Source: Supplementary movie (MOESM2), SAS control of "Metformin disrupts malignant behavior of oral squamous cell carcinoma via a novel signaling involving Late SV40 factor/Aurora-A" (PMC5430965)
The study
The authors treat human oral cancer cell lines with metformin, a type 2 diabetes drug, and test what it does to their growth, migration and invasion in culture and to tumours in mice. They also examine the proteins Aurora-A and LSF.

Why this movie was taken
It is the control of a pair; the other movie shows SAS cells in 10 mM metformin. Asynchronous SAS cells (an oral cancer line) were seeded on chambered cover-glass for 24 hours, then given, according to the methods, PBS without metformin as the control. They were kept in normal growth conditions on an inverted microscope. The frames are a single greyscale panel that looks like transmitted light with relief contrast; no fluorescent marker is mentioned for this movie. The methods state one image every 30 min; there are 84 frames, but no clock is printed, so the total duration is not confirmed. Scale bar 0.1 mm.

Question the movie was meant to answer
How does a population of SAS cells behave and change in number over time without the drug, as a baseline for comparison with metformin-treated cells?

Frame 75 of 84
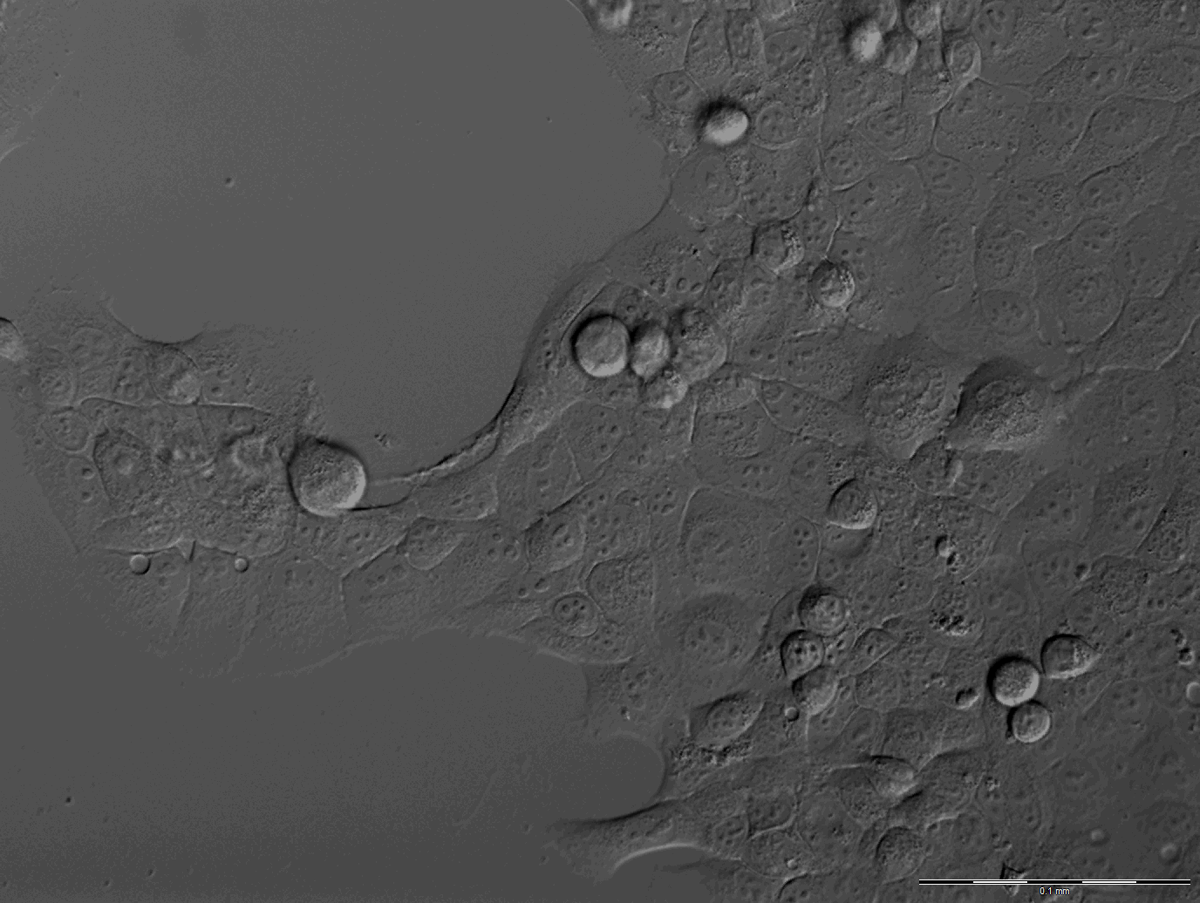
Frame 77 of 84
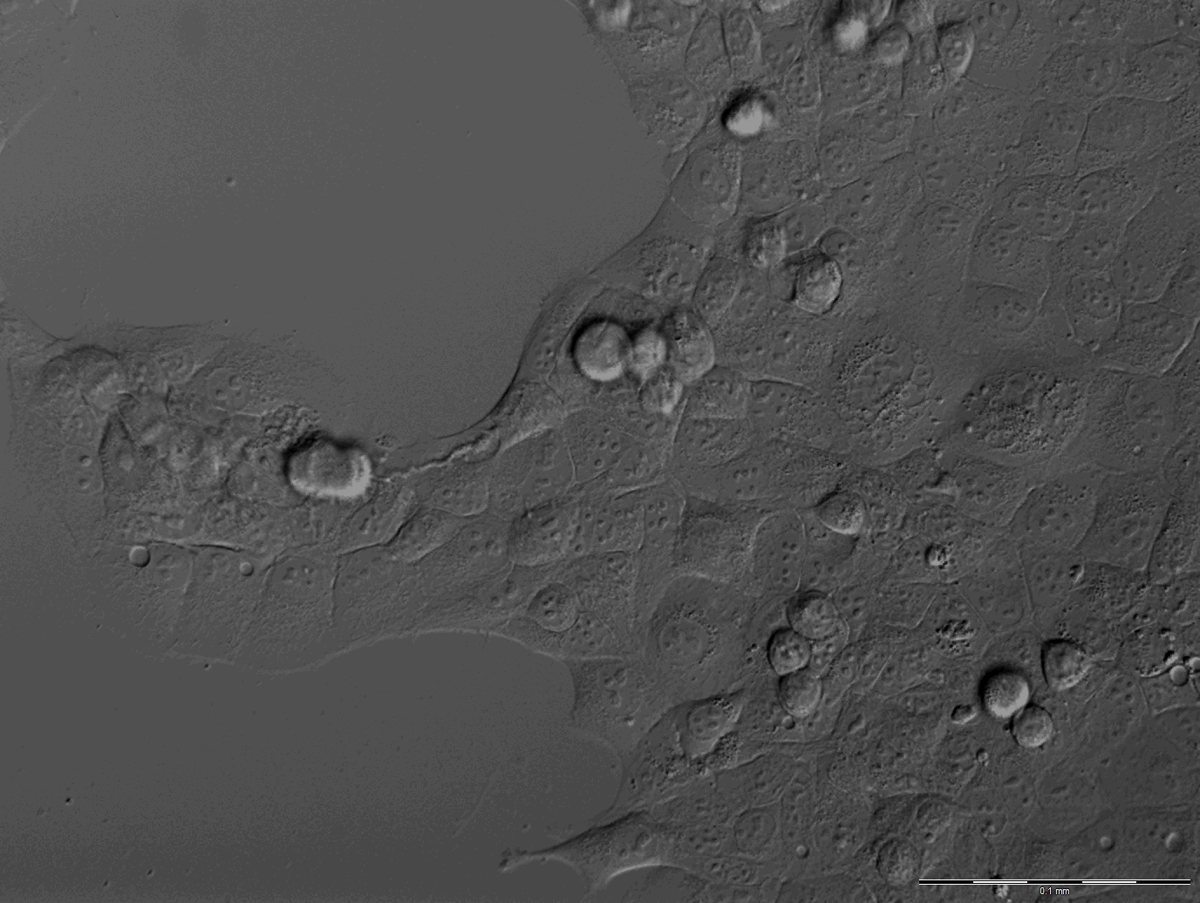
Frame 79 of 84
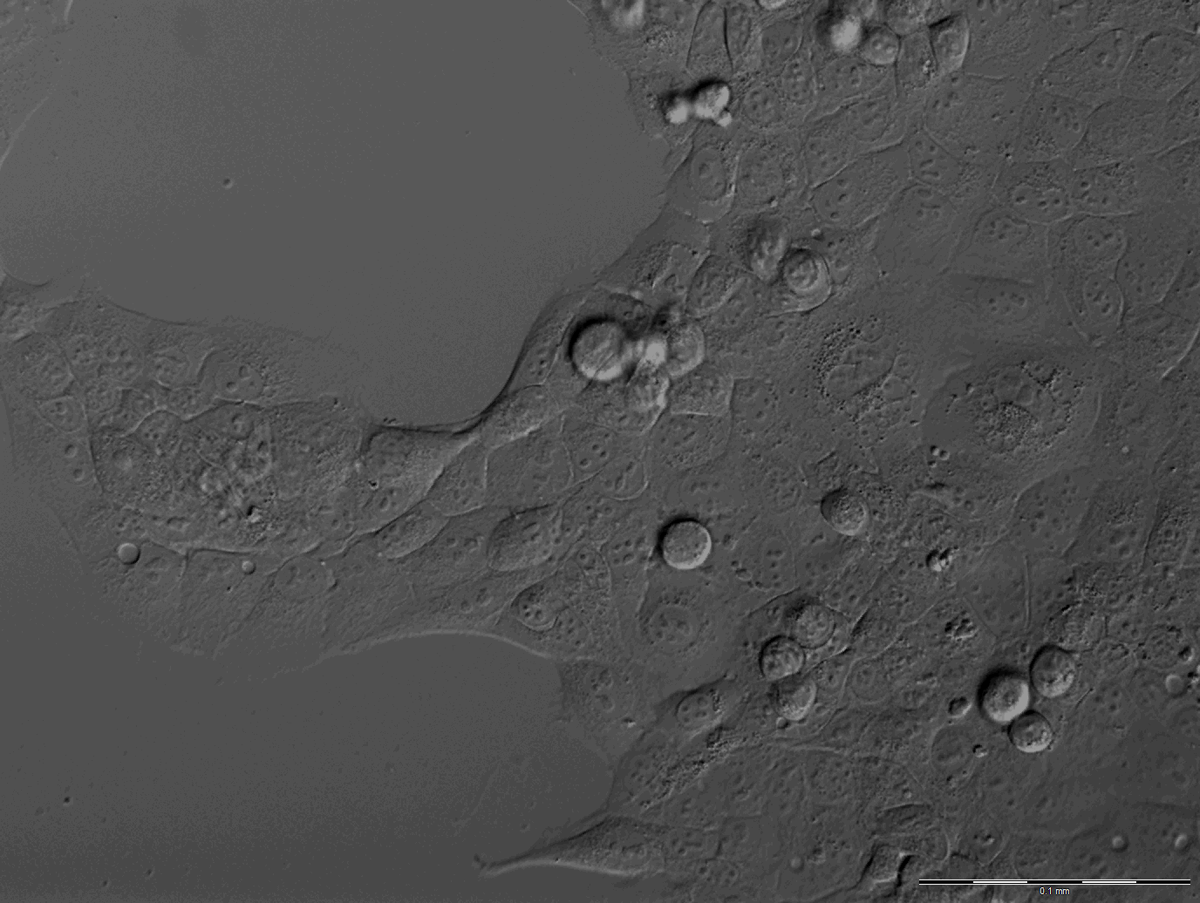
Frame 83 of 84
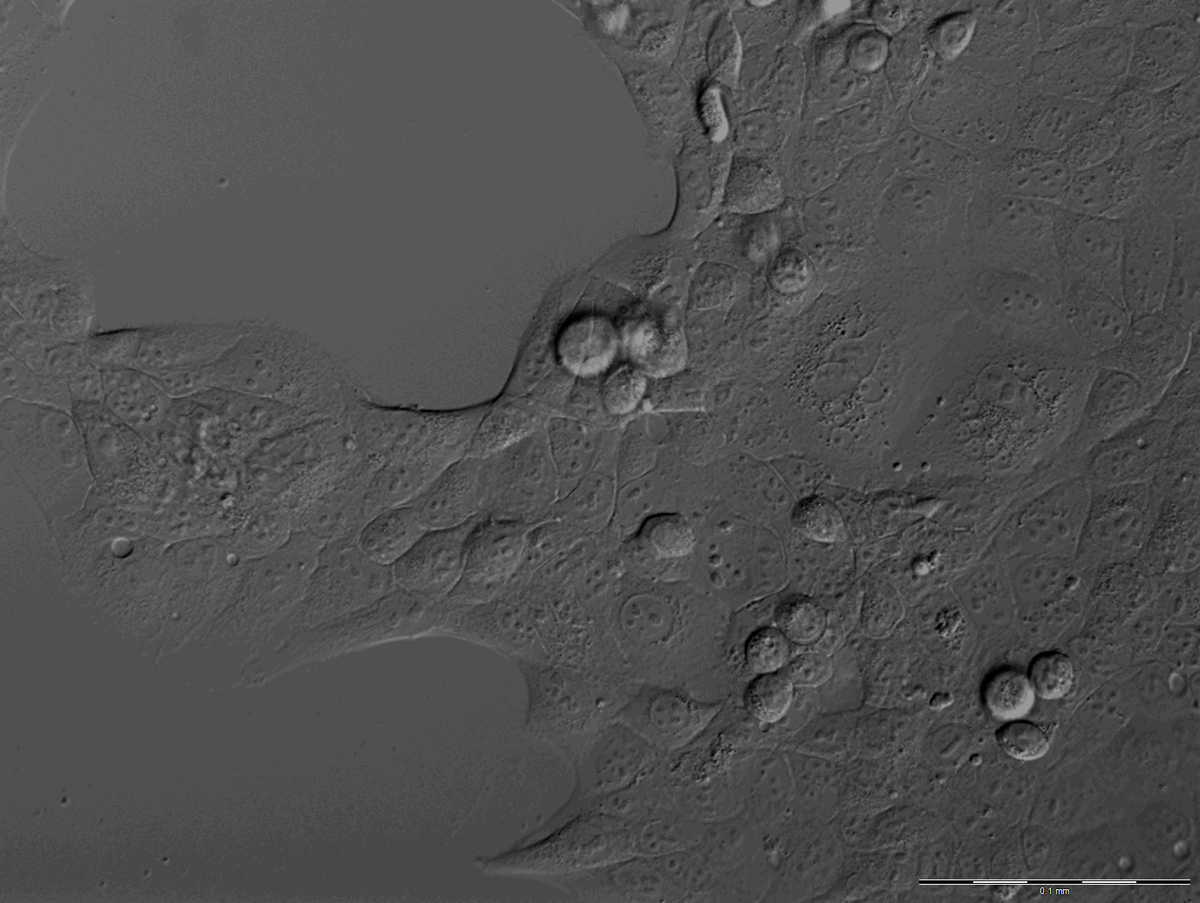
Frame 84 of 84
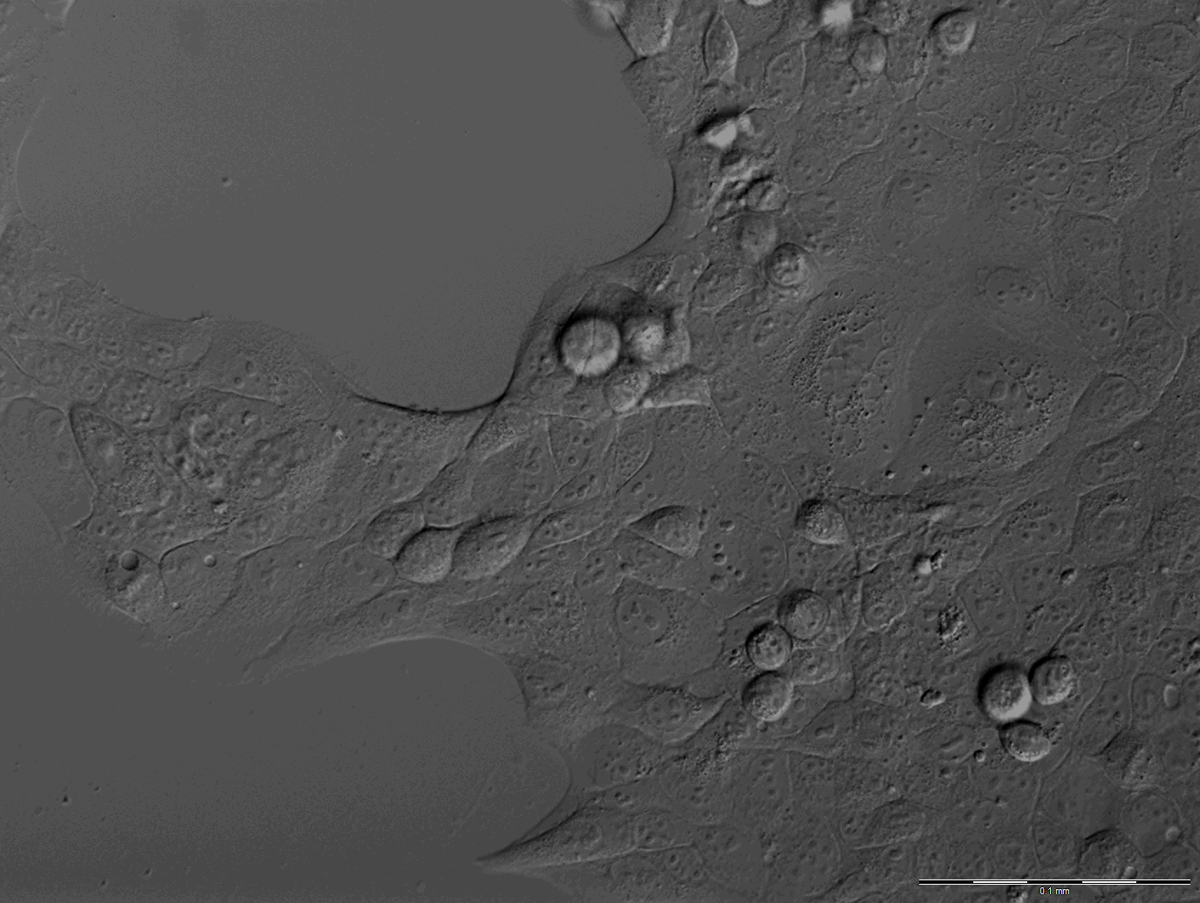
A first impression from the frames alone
A cell round for about 16 h breaks into lobes, then the lobes merge again. The cell is spherical from about frame 47-48, irregular at 77, and several unequal bright bodies at 79. At frame 81 one small sphere occupies the site, an elongated refractile body at 83, and an irregular bright body again at 84. True apoptotic fragmentation is normally one-way, so regathering within about 1 h is unexpected. Inference: late slippage with violent blebbing or a failed multi-lobed cleavage that regresses, rather than simple death. Loss of some fragments is an alternative, since the later sphere looks smaller.

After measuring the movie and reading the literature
A long-rounded cell turns lumpy, then compact again
In the untreated cancer-cell movie, one cell that had been a ball for about 30 frames became lobed and was a single compact body again two frames later, but nothing shows that its lobes had ever separated or whether it was alive, dividing or dying.

No test of life, chromosomes or contractility can be run on this movie, and it ends five frames after the lobing. The cause is therefore untested, and the claim concerns one cell.

What is seen: a cell near the upper rim of the untreated SAS sheet was flat with a visible nucleus in frames 38-44, contracted at 45-46 and was a ball from 47, while two neighbours rounded and divided beside it. From 52 to 73 its outline was steady at about 2,280-2,540 px, apart from one failed segmentation. It deformed from 73-74, had three unequal lobes at 79, was one bent body at 80, compact at 81-82, elongated at 83 and irregular at 84.

Breaking apart and merging are not shown. The lobes stayed joined at three of four thresholds. The same test separated 4 of 5 known dividing pairs at the middle threshold but missed one touching pair, so joined lobes are favoured, not proven; by brightness alone there are three bodies. The later profile is smaller (1,640-1,937 px against about 2,380), which speaks for shrinkage or loss, though focus and shadow also changed.

The '16 h' is uncertain. Matched by eye, the paper's 15h and 24h stills are frames 46 and about 71, but 7.5h is about frame 15. The round phase was about 11-15.5 h.

Of four long-rounded cells followed in this movie, two lobed and became compact (the target and lower-right cell C) and two stayed round. C looked smooth and angular after lobing and lasted to the end, but a residual body lay beside it. A fifth cell, B, became two bridged lobes one frame after rounding and then a sphere, later mottled. The metformin movie offered no comparable cell in the frames sampled.

My preferred reading, at about 45%, is reversible blebbing or amoeboid-like deformation of an intact, weakly attached cell. Slow death with shrinkage is close behind (about 35%). Failed cleavage or slippage is weaker (about 15%): the nucleus disappears from view at 46-47, but no chromosomes or re-spreading are seen.

Regathering is less surprising than the first reader supposed. Blebs retract on living and even apoptotic unattached cells (PMC6414319), and apoptotic bodies have been filmed fusing back after stimulus removal (PMC6170572). The source paper shows this movie only in Fig 1D, whose last still precedes the event, and no passage found describes it. What is left as new is one unmarked example of a known kind, so interest is low.

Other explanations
(A) Slow death with blebbing, shrinkage or loss of small fragments; about 35%. FOR: smaller profile after 79, irregular at the last frame, very long rounding, B's later mottling. AGAINST: no lasting cluster of fragments at 80-83; marked shape changes at 83-84. Needed test: caspase or membrane dye; cannot be run.
(B) Failed multi-lobed cleavage or mitotic slippage (first reader's reading); about 15%. FOR: nucleus visible to 44, not seen by 46-47; three lobes; neighbours divide within about 2 frames. AGAINST: no chromosomes identifiable, no re-spreading by 84, repeated deformation after 80. Cell B (sphere 68, two bridged lobes 69, bean 70, sphere 71) resembles a failed two-lobed division more than the target does. Needed test: chromosome marker; cannot be run.
(C) Recovery from apoptosis (anastasis); about 2%; no apoptotic marker and no stimulus removed.
(D) Identity switch or pushing by neighbours; about 3%; the target is the only bright body continuously at the site 73-83, with 20-30 min gaps.

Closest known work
NEAREST OPENED: PMC6414319 (passages): dynamic versus apoptotic blebbing in freshly plated human embryonic stem cells; dynamic blebs retract on caspase-negative cells that can then attach, and apoptotic blebs also retract, more slowly. Same: reversible protrusions on rounded, poorly attached cells. Differs: blebs lasting seconds, other cell type, markers used. Left as new: only the example itself, coarse lobes on one long-rounded, untreated SAS cell.
PMC6170572 (opened, passages): anastasis review; HeLa apoptotic bodies fuse back to the cell after staurosporine wash-out. Same: fragments can regather. Differs: stimulus and wash-out; here separation is unproven.
PMC3006339 (opened, passages): slippage and death as competing ends of drug-induced mitotic arrest. Same: possible ends of a long-rounded cell. Differs: the passages returned describe drug arrest and do not mention lobing.
PMC13286362 (not opened, abstract): amoeboid, rounded, blebbing cancer cells. Same in kind; different material.

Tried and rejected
First tracking attempt used a wrong seed and too low a threshold and jumped to other cells; only its frame-difference check is kept. Its shift estimates are unreliable because the reference area contained moving cells. Second tracking is valid except 46, 48-50, 51 (partial neighbour), 68, 81 and 84. Separation test against real divisions: 4 of 5 pairs detected as separate at threshold 22, so it is suggestive only; cell C windows there were off-centre and are discarded. Volume from DIC brightness not attempted (clipping, focus). Literature searches found no SAS-specific report of this kind.

